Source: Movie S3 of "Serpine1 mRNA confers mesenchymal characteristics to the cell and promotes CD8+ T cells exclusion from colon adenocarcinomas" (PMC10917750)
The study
The authors use NMuMG cells, a non-transformed mouse mammary epithelial line, to ask whether Serpine1 mRNA has effects on cell behaviour separate from those of the protein it encodes.

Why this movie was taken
It is a wound-healing (migration) assay on cells whose Serpine1 gene was disrupted by a CRISPR-Cas9 deletion. Three panels are stacked: top, Serpine1-/-; middle, Serpine1-/- + Serpine1 WT (normal cDNA put back); bottom, Serpine1-/- + Serpine1 ATG* (cDNA with four ATG codons mutated to prevent translation). Transmitted-light greyscale, with no fluorescent marker. Cells were grown around a culture insert, whose removal leaves a cell-free gap of nominally 400 µm, seen as the vertical band in each panel. Each panel has its own clock, from 00:00:00.000 to about 03:01:50, apparently h:min:s; the text instead describes recordings of 23 to 24 h at 10 or 20 min intervals, so the time scale is uncertain. No scale bar.

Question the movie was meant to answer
How do the cells at the gap edges behave over time, and does this differ between the three cell lines?

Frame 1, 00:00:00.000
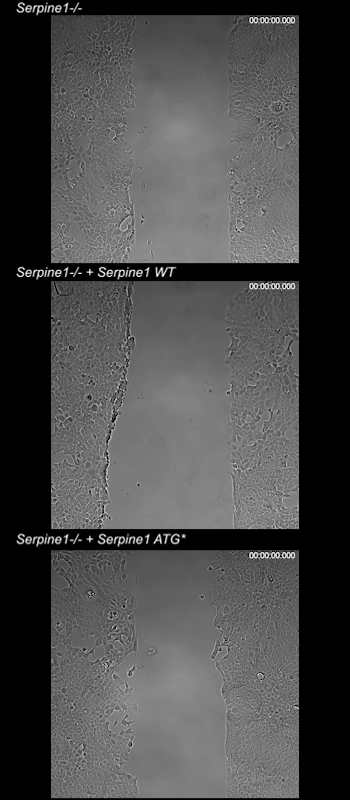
Each panel holds two facing sheets of NMuMG mammary epithelial cells, held together by cadherin junctions and anchored to the substrate by integrins. Removing the insert gives the border cells a free side without scraping them. In epithelia like this, border cells then usually polarise, push actin-driven lamellipodia into the space and pull followers along through their junctions, so closure is mainly crawling, with some help from spreading and division.

Serpine1 encodes PAI-1, a secreted inhibitor of the proteases uPA and tPA that also binds vitronectin, and so can alter both matrix turnover and adhesion. The knockout lacks functional PAI-1; the WT cDNA restores message and protein, whereas ATG* should supply message with little or no protein. If ATG* cells behave like WT cells rather than knockout cells, that would point to a role for the RNA itself.

At this moment the sheets have barely begun to respond: all three gaps are open and nearly empty, and the knockout borders still keep the insert's straight outline. The starting states differ, though. One WT border carries a dense, refractile rim, probably piled-up or damaged cells, and its gap widens along its length. The ATG* borders are more ragged, with cells protruding beside small holes, so advance should be judged from each border's own starting line.

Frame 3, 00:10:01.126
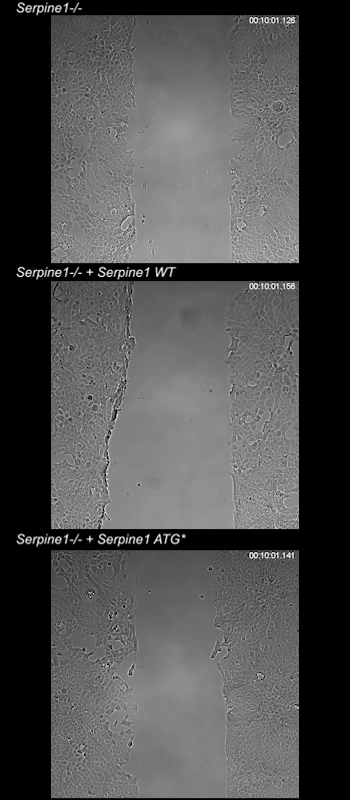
All three lines are still in the earliest phase after insert removal, and no border has clearly advanced. The knockout edges keep the same notches and pointed protrusions, and the ATG* edges keep the same holes and projecting cells. If the clock reads hours, minutes and seconds, this step is about 10 minutes. Epithelial sheets commonly move some 10–30 µm per hour, so even a crawling border would gain only a few micrometres, hard to see at this magnification. The border cells may already be reorganising actin and adhesions, but a true lag cannot be told from slow movement, and the genotypes cannot yet be ranked.

The clearest local change is in the WT sheet, where the dense rim looks narrower and smoother along much of its length while the border stays in place. Crowded cells there are probably settling and respreading, or loose dead material is detaching; a focus difference could contribute. This is rim remodelling rather than closure.

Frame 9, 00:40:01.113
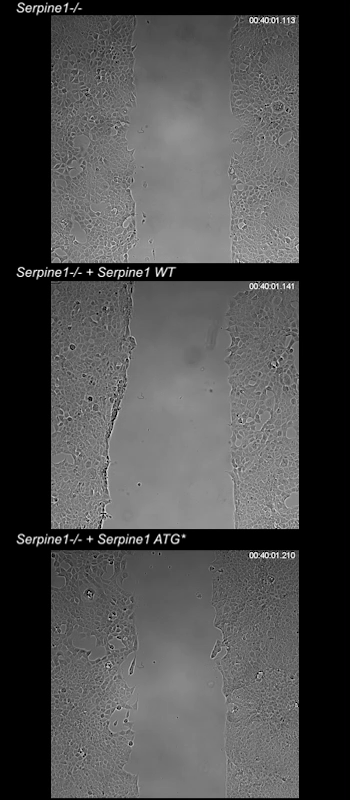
The border cells are still reshaping rather than carrying their sheets forward, as all three gaps keep nearly the same width over this half hour. Along one knockout border, a few cells round up and a neighbouring edge segment thickens and pulls in slightly, while the pointed protrusions beside them hold their place. This suggests local adhesion turnover and contractility without coordinated crawling, though rounding before division is possible.

In the WT line, the dense rim keeps breaking into a looser, granular row of cells or remnants, a gradual change that makes a simple focus difference less likely. In the ATG* sheet, refractile cells around the holes look flatter and one hole behind the border is clearer; these cells are probably respreading and shifting, but the hole has not healed.

Any effect of PAI-1 or its message on closure remains unresolved. The clock advances in 10-minute steps, matching one stated imaging interval and supporting hours:minutes:seconds.

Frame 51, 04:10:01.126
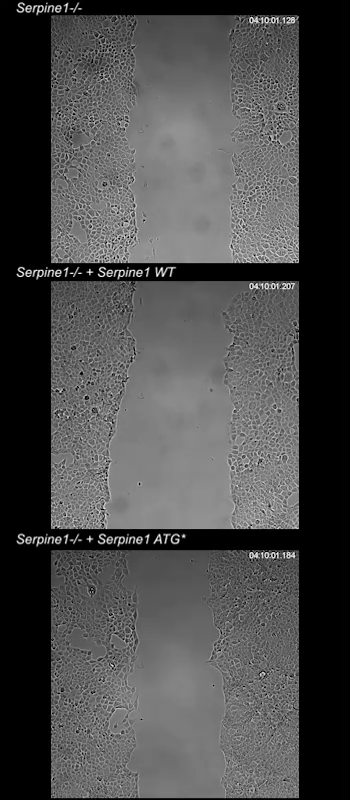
The knockout sheets still do not crawl forward as a unit: after three and a half hours their notches, points and gap width are almost unchanged. Using the nominal 400 µm gap as a ruler, typical epithelial speeds would have given a visible advance, so slow or delayed migration is now a real finding. Behind one border, a large, flat, rounded cell collapses within 10 minutes, just before 04:10, into a compact refractile body. So abrupt a collapse fits death better than ordinary rounding, although division is not excluded.

In the WT line, the dense rim has partly dispersed, exposing a scalloped cellular border along some stretches, and the gap narrows only slightly. The ATG* sheet shows the clearest advance: loose elongated cells join the borders and fill concave stretches, one blunt projection pushes into the gap, and the borders gain about 10 µm each on average, while holes behind one of them persist. Lamellipodial crawling and reattachment probably drive this, but ragged starting edges inflate such early gains, so the genotypes cannot yet be ranked.

Cell outlines sharpen in all lines, perhaps from compaction, though focus drift could explain it. The clock has passed the listed end, favouring a day-long recording.

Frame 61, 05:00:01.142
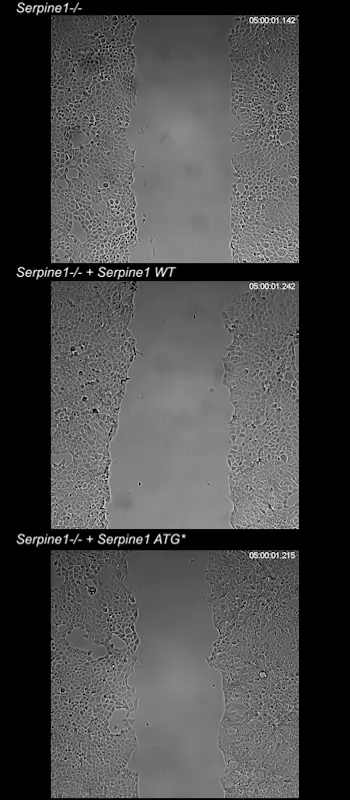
The knockout border cells remain anchored where they were: over 50 minutes the same notches and pointed cells hold their positions, with small changes in outline but no net advance. Their free edges are probably still protruding and retracting without enough traction to carry the sheet forward. The cell that collapsed behind the border stays compact and has produced no daughters, which leans toward death. A thin, elongated body crosses most of the knockout gap within half an hour, roughly 10 µm per minute using the nominal gap width. That is far too fast for epithelial crawling, so it is almost certainly debris carried by the medium, not a scout cell.

The WT borders also stay essentially in place, and rim remnants still line part of one edge. The ATG* projection holds its earlier gain without clearly extending. Behind the opposite border, both the lower and the upper holes stay open at about the same size, so their surrounding cells have not yet begun to fill them measurably. Neither hole filling nor sheet advance separates the lines over this interval, and no genotype difference in closure is established.

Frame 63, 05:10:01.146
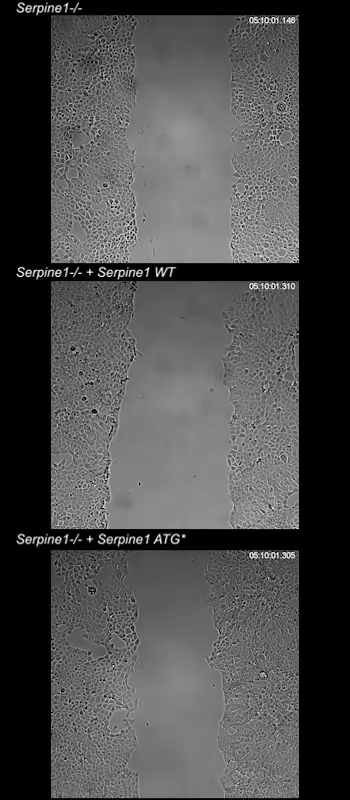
The knockout border cells stay anchored over this 10-minute step. The small remnants stuck to the floor of the gap make useful landmarks: they have not moved, and the facing border has come no closer to them. The deep notch in the opposite border and the small cell-free space just behind it also persist. This border is therefore neither crawling forward nor retracting measurably, and its cell-cell contacts look intact. At typical epithelial speeds only a few micrometres of advance would be expected in this time, so the step adds little by itself to the evidence for slow migration. A few cells behind the border change slightly in brightness or outline, probably from small shape changes, with no clear division or death.

The WT borders and the ATG* projection and holes are likewise unchanged. The lines still cannot be ranked, and nothing here shows whether PAI-1 protein or its message affects closure.

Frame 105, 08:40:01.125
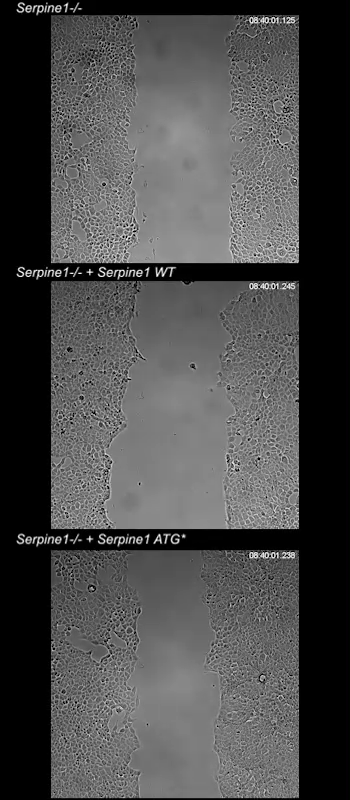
The border cells of both rescued lines are now crawling, while the knockout borders still hold their places: the clearest hint so far of a difference between genotypes. In the WT line, a blunt group of cells gradually bulges out of the border that carried the dense rim. Opposite, stretches on either side of a lagging notch edge forward, deepening it. Fixed specks in the gap stay put, so this is not a shift of the field. With the nominal gap as a ruler, the best stretches gain roughly 15–30 µm in 3.5 hours, slow for an epithelium. Leader groups probably pull neighbours through their junctions, while notches may mark weaker traction or rim remnants.

The ATG* gap narrows by about as much as the WT gap, some 20–25 µm on average, mainly on the projection's side; the lower hole opposite shrinks as cells spread into it, while the upper ones persist. In the knockout sheet, the collapsed cell is still a compact body after more than four hours, so it is more likely dying than dividing. Advance in both lines fits an effect of the message without protein, but one field each, with uneven starting edges, cannot establish it.

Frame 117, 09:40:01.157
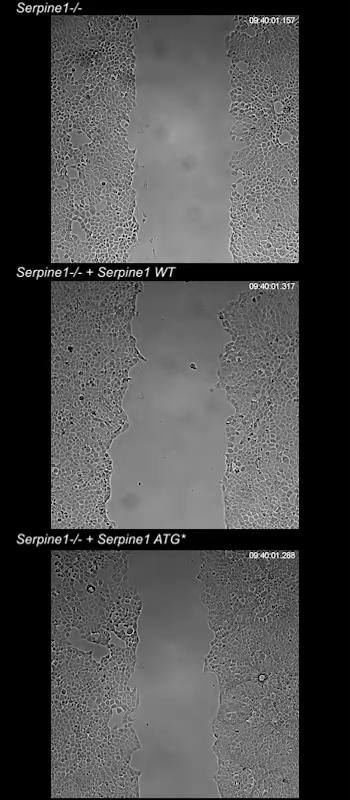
The knockout border cells stay anchored through another hour: their points and notches keep the same distance from the remnants fixed to the gap floor. Behind this border, a small pale patch among compact cells becomes rounder and more distinct, perhaps a flat cell or a gap between cells, while the larger cell-free spaces persist. The sheet is therefore making local shape changes without using the free space ahead, so the block is probably in directed protrusion or traction rather than in all cell movement.

WT and ATG* cells keep creeping forward at similar rates, each gap narrowing by roughly 10 µm on average in the hour by the nominal ruler. WT cells gain on both sides, most at the bulge, where stretches move perhaps 10–15 µm. In the ATG* line nearly all the gain is on the projection's side; the facing border barely moves and its upper hole remains open. Near that border one cell stays round throughout the hour, and its bright halo strengthens. That is long for mitosis and no daughters appear, so detachment or death is as likely as division. Closure in both rescued lines is thus slow and patchy, so the hint of a genotype difference persists without being settled.

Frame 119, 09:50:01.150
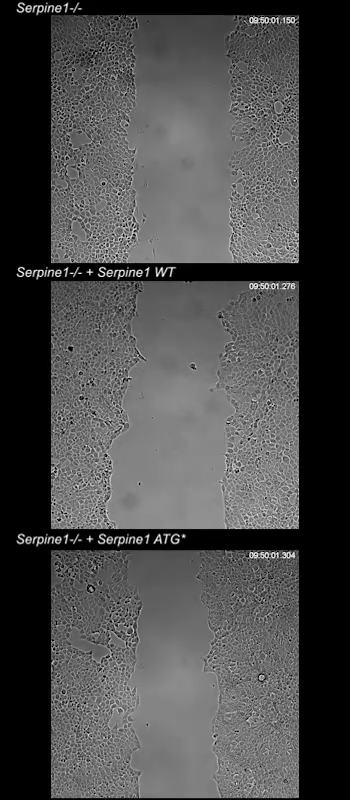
None of the three sheets advances measurably in these 10 minutes, as expected when even the fastest stretches so far gained only a few micrometres per hour. The knockout border cells keep the same points and notch, at the same distance from the remnants on the gap floor. The pale rounded patch behind that border also persists, so it was not a passing shape change, although a flat cell and a small gap in the sheet still cannot be told apart. The WT bulge and the ATG* projection hold their earlier gains, and the upper ATG* hole stays open.

In the ATG* sheet, the round cell near the border is still round and haloed, with no sign yet of respreading or of daughters. It has now kept that shape for well over an hour, which fits a detaching or dying cell at least as well as a dividing one. This step neither strengthens nor weakens the hint that the rescued lines move more than the knockout.

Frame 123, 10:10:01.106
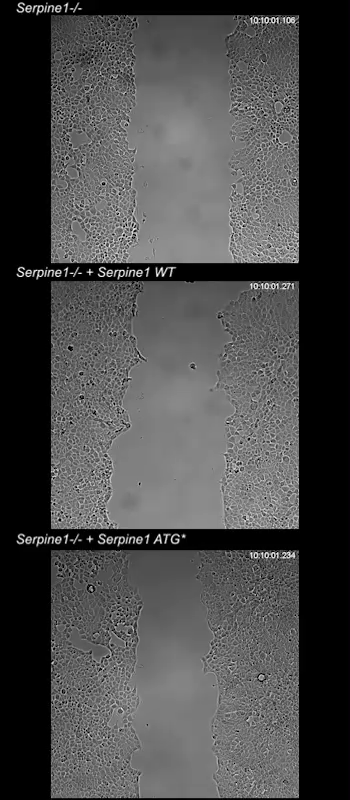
None of the three sheets gains measurable ground in these 20 minutes, and at the few micrometres per hour seen in the best stretches, none would be expected to. The knockout borders keep their notches and their distance from the remnants on the gap floor. The WT bulge and the ATG* projection hold their positions, and the upper ATG* hole stays open. The main local event is in the ATG* sheet: the long-rounded cell near the border shrinks by 10:00 to a small dense remnant beside a pale patch. Death or extrusion is the likelier reading, since no spread daughters appear.

The shape of the knockout cells qualifies my earlier suggestion of blocked directed protrusion. On either side of the deep notch, the border cells are larger and flatter than the compact cells behind them, and some fan out toward the gap. They can therefore spread and orient toward free space, so polarity is not wholly lost. The limiting step may be turning that spreading into sustained traction, or drawing the crowded followers along, but adhesion and force are not visible here. The genotype comparison is unchanged.

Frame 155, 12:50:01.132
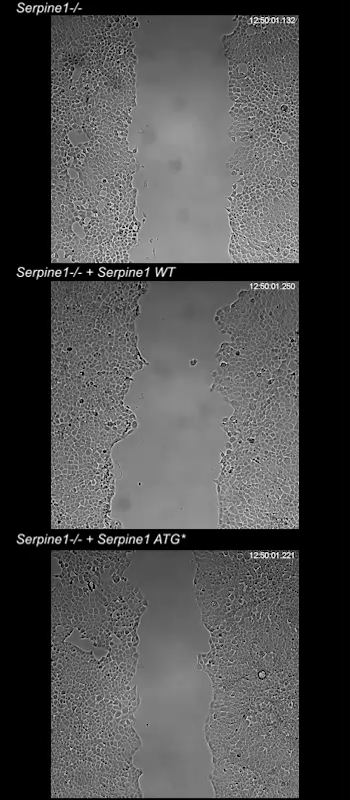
Both rescued lines are now moving as sheets, while the knockout borders remain almost stationary. In the ATG\* line the border that had lagged now bulges into the gap in places, though it gains only about 5 µm on average; the facing border does most of the work, advancing about 20 µm along nearly its whole length. Most of the smaller spaces behind the lagging border have closed, although the largest persists. WT cells advance on both sides, about 15–20 µm on average, most strongly at the bulge beside the notch. By the nominal ruler the best stretches gain roughly 25–40 µm in 2 h 40 min, clearly faster than before, so more border cells are probably gaining traction and drawing followers along.

Knockout cells gain at most a few micrometres along most of their borders and stay short of the fixed remnants, yet several spaces within their sheets shrink or close. They can therefore spread into enclosed spaces, where neighbours surround them, without advancing across the wide gap. This strengthens the genotype difference and fits an RNA effect, but one field per line cannot establish it.

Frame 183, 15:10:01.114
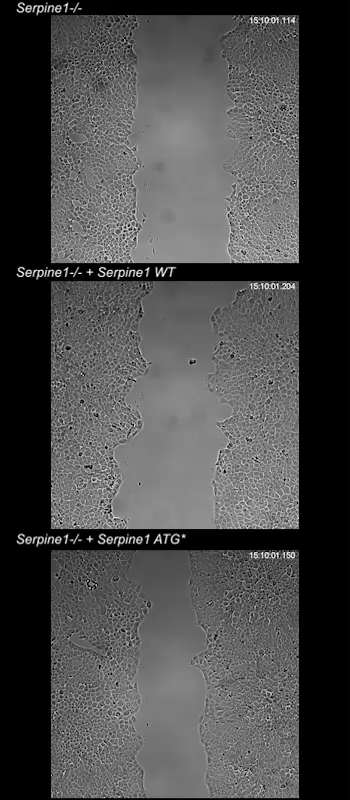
Both rescued lines keep crawling as sheets, and more of each border now takes part. ATG\* cells advance along most of the projection's side, roughly 20–30 µm by the nominal ruler in 2 h 20 min, and about half as far on the other. WT cells gain about 15–25 µm in places on both sides, including the bulge and, more slowly, the lagging stretch beside it. Neighbours are probably being recruited to leader groups through their junctions, with spreading behind them.

The large ATG\* hole that had persisted for hours narrows steadily to a slit. Its surrounding cells probably crawl or spread inward, perhaps helped by contractile tension along the rim.

The knockout sheet also shrinks its enclosed spaces, and it now makes its first clear outward move: below the notch, one group of border cells spreads into a pointed lobe, gaining perhaps 20–30 µm and reaching the nearest gap-floor remnant. Cells just above it stretch into a line, suggesting local pulling. Elsewhere the two borders gain only several micrometres, so a local leader does not yet bring the sheet with it. The genotype difference persists; PAI-1 protein levels and starting density remain unmeasured here.

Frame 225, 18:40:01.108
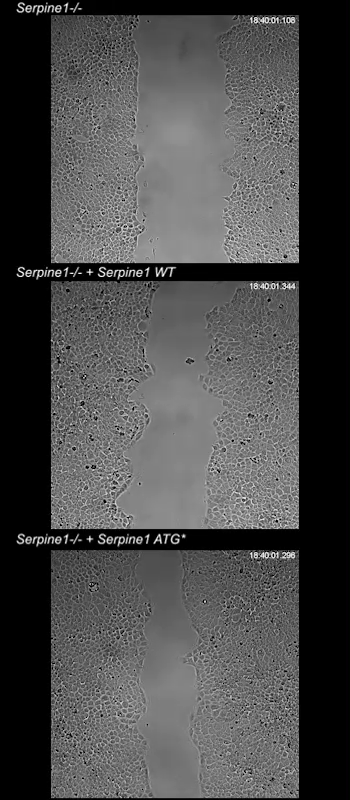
Closure in both rescued lines is now sustained and broad, whereas the knockout advances far less. Most ATG\* border stretches gain roughly 20–50 µm in 3.5 hours by the nominal ruler, and the slit behind one border closes by about 17:30. WT cells gain a similar amount along much of both borders. The lagging WT notch, previously slow, now fills fastest from its upper flank, probably because advanced neighbours draw its cells forward through junctions and respreading cells regain traction. The gap is now about half its own starting width in ATG\*, 60% in WT and 87% in the knockout.

Knockout cells close one of the two remaining spaces behind one border by about 18:00 and narrow the other to a slit. Both knockout borders creep about 10 µm on average, and one pointed group pushes 20–30 µm, level with a gap-floor remnant. At a protruding point, a border cell is rounded by 15:50 and flattened again by about 17:10. This timing fits mitosis, though daughters are not resolved. Rounding and spreading therefore remain possible, and sustained outward migration of the whole border is what differs. ATG\* moving like WT supports a protein-independent RNA effect, still in one field per line.

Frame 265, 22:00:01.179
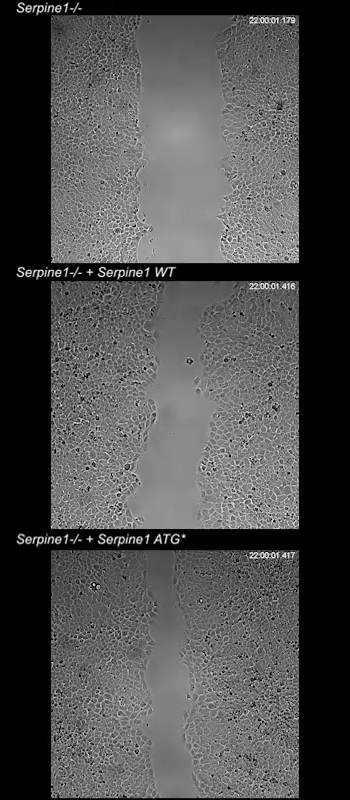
Both rescued lines are still closing their gaps as coordinated sheets, and lagging cells are now catching up with the leaders. In the ATG\* line, the border cells fill the concave stretch beside the blunt projection, gaining perhaps 45–60 µm by the nominal ruler in 3 h 20 min. The projection merges into a smoother front, probably because junctional pulling and open substrate bring the lagging cells forward. The narrowest ATG\* stretch is down to roughly 70 µm, under a fifth of the nominal starting width. WT cells gain roughly 20–50 µm on both sides, and their notch keeps filling, though the lower border near a dark clump still trails.

Knockout cells now creep on both sides. One border fills its upper notch and pushes a pointed cell about 25 µm further, past the nearest gap-floor remnants, and the facing border moves about 15 µm along most of its length. Its last enclosed slit also closes, by about 20:00. The gap is still about 80% of its starting width, so migration is strongly slowed and delayed rather than abolished. ATG\* closure at least matching WT continues to support an RNA effect, but residual protein, cell density and replicate fields cannot be judged here.

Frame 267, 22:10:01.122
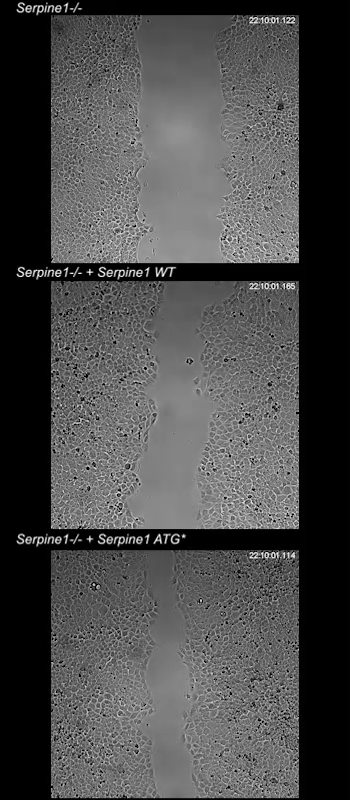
The border cells of all three lines hold essentially the same positions over these 10 minutes, which is expected even if the rescued sheets are still crawling. At their recent rates, the fastest ATG\* stretch would gain only about 3–4 µm by the nominal ruler and most WT stretches 1–3 µm, too little to resolve here. This step therefore shows neither a stall nor continued closure.

The knockout's pointed cells keep their shape and their distance from the fixed remnants. The most advanced one sits at the end of a short, narrow tongue of cells, while the border on either side lies well behind. These protrusions are thus stable for at least this long, probably held by adhesions at the tip, and the tongue suggests that a tip cell can draw a few followers but not a wide stretch of border. A short, thin body newly present in mid-gap has no cell attached to it and is most likely drifting debris rather than a migrating cell. The genotype comparison is unchanged.

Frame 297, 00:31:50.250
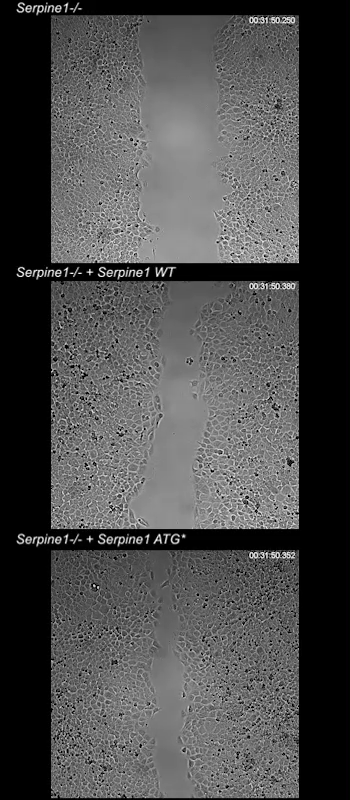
The knockout border now sends out small leader groups, and both its borders creep forward more than before, though unevenly. By the nominal ruler, one tip cell moves steadily away from its border, perhaps 20–25 µm further past the fixed remnants, with a short tongue of cells trailing it. Above it, border cells fan out perhaps 10–20 µm, while the deep notch between them barely changes. The facing border advances about 15 µm on average along most of its length, up to 20–30 µm in places. Knockout cells can therefore gain traction, so the deficit probably lies in starting promptly and in moving the border evenly rather than in crawling itself.

WT and ATG\* sheets keep narrowing their gaps along most of their length, by roughly 40–45 µm in total on average against nearly 30 µm for the knockout. In the narrowest ATG\* stretch, elongated cells reach into the space, but no contact across it is resolved. The genotype difference persists, but it now lies more in the ground already covered than in an absence of movement.

The clock has passed 24 h and restarted, with the cells continuing smoothly across the restart, so this frame is about 24.5 h in and the listed end means about 27 h, not 3 h.

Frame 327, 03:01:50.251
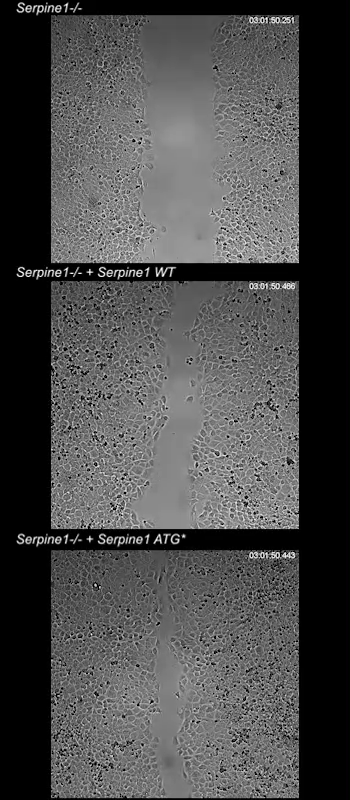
Both rescued lines are still crawling as the recording ends, about 27 h in. ATG\* cells have the least left to close: over 2.5 h the waist above the blunt projection's former site narrows steadily to perhaps 40–60 µm by the nominal ruler, and the wider pocket below loses roughly 30–40 µm as both borders move in. Elongated cells from the two sides nearly meet in the upper stretch, but no junction across the gap is resolved, so contact inhibition has probably not yet begun there. WT cells close slightly faster over this interval, about 40 µm in total against about 30 µm for ATG\*, though their lower notch still lags.

The knockout's tip cell edges perhaps 25 µm further into the gap, and both its borders creep about 10 µm on average, yet the gap keeps about two-thirds of its starting width. A late start and slow, uneven advance thus remain its main deficit, rather than an inability to move.

ATG\* restoring closure supports a protein-independent role for Serpine1 mRNA. However, this movie has one field per line, no empty-vector control, and no measurement of PAI-1 or proliferation.

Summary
NMuMG cells form junction-linked sheets. At a free border, cells in such epithelia usually extend lamellipodia, pull on the substrate and draw followers along; those forces are not visible here. For about the first 5 h, border cells mainly reshaped and respread, and the dense WT rim loosened; the gap narrowed about 5% in the rescued lines and not measurably in the knockout. By 08:40 both rescued lines were advancing in patches. From about 10–12 h more border cells joined, each gap then closing at roughly 10–18 µm per hour by the nominal ruler. By 18:40 the gap was about half its starting width in ATG\*, 60% in WT and 87% in the knockout. Knockout borders began to creep at about 12–13 h, first as a local lobe, and their gap closed at about 6 µm per hour, rising to 8–10 late on. The knockout sheet closed most of its internal holes by 18:00 and the last by about 20:00.

At the end, about 27 h because the clock restarts at 24 h without a break in the cells' motion, the knockout gap is about two-thirds of its starting width. The WT gap is about a quarter to a third; the ATG\* gap averages a fifth or less and is nearly closed above. No line closed completely.

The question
The movie answers it partly. WT and ATG\* cells advance as sheets, whereas knockout cells advance late, slowly and unevenly. The lines are similar at 05:00, diverge by 08:40–09:50, and differ clearly at 18:40 and in the last frame. ATG\* closes at least as far as WT relative to its start, as expected if Serpine1 mRNA promotes migration without its protein; in absolute distance the two are alike, because the ATG\* gap started narrower. Whether the RNA is the cause is not settled. There is one field per line, starting borders and widths differ, and no empty-vector control is shown. The paper's Movie S2 supplies a partial control: control cells close their gap within 24 h and Serpine1-/- cells lag, but there the knockout loses over half its gap in about 16.5 h, so the near-standstill seen here varies between recordings. PAI-1 protein, transcript level and proliferation are not measured here, so residual translation, clonal differences or growth could contribute.

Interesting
1. Knockout cells closed enclosed holes between 09:50 and about 20:00 while their outer borders moved little. Crawling and contraction of an actomyosin cable both close epithelial gaps, in proportions set by gap geometry (PMC4510701), so small holes may need only spreading or rim tension, whereas wide gaps need sustained traction and follower recruitment. I am fairly sure of the observation, not the mechanism. Test with micropatterned holes of graded size, traction microscopy and myosin inhibition.

2. The knockout barely moved for about 12 h, then crept at an increasing rate, with slightly over half of its closure after 18:40. Its migration is therefore delayed as well as slow, perhaps until compensation or crowding builds up. I am fairly sure of the timing; the nominal ruler is rough. Test with replicate border tracking beyond 27 h, with proliferation blocked, and RNA sequencing before and after onset.

3. Small, compact, optically dense bodies multiply within all three sheets after about 19:00, several-fold in both rescued lines and less in the knockout, and in the rescued lines they are sparser near the borders by the end. They could be dying or extruded cells, perhaps from crowding, or rounded mitotic cells; focus may exaggerate them. One knockout cell that collapsed at 04:10 stayed compact for over 8 h without daughters, so at least some such bodies are probably dying cells. I am sure they increase, unsure what most are. Test with cleaved caspase-3, a viability dye and phospho-histone H3, mapped against cell density.

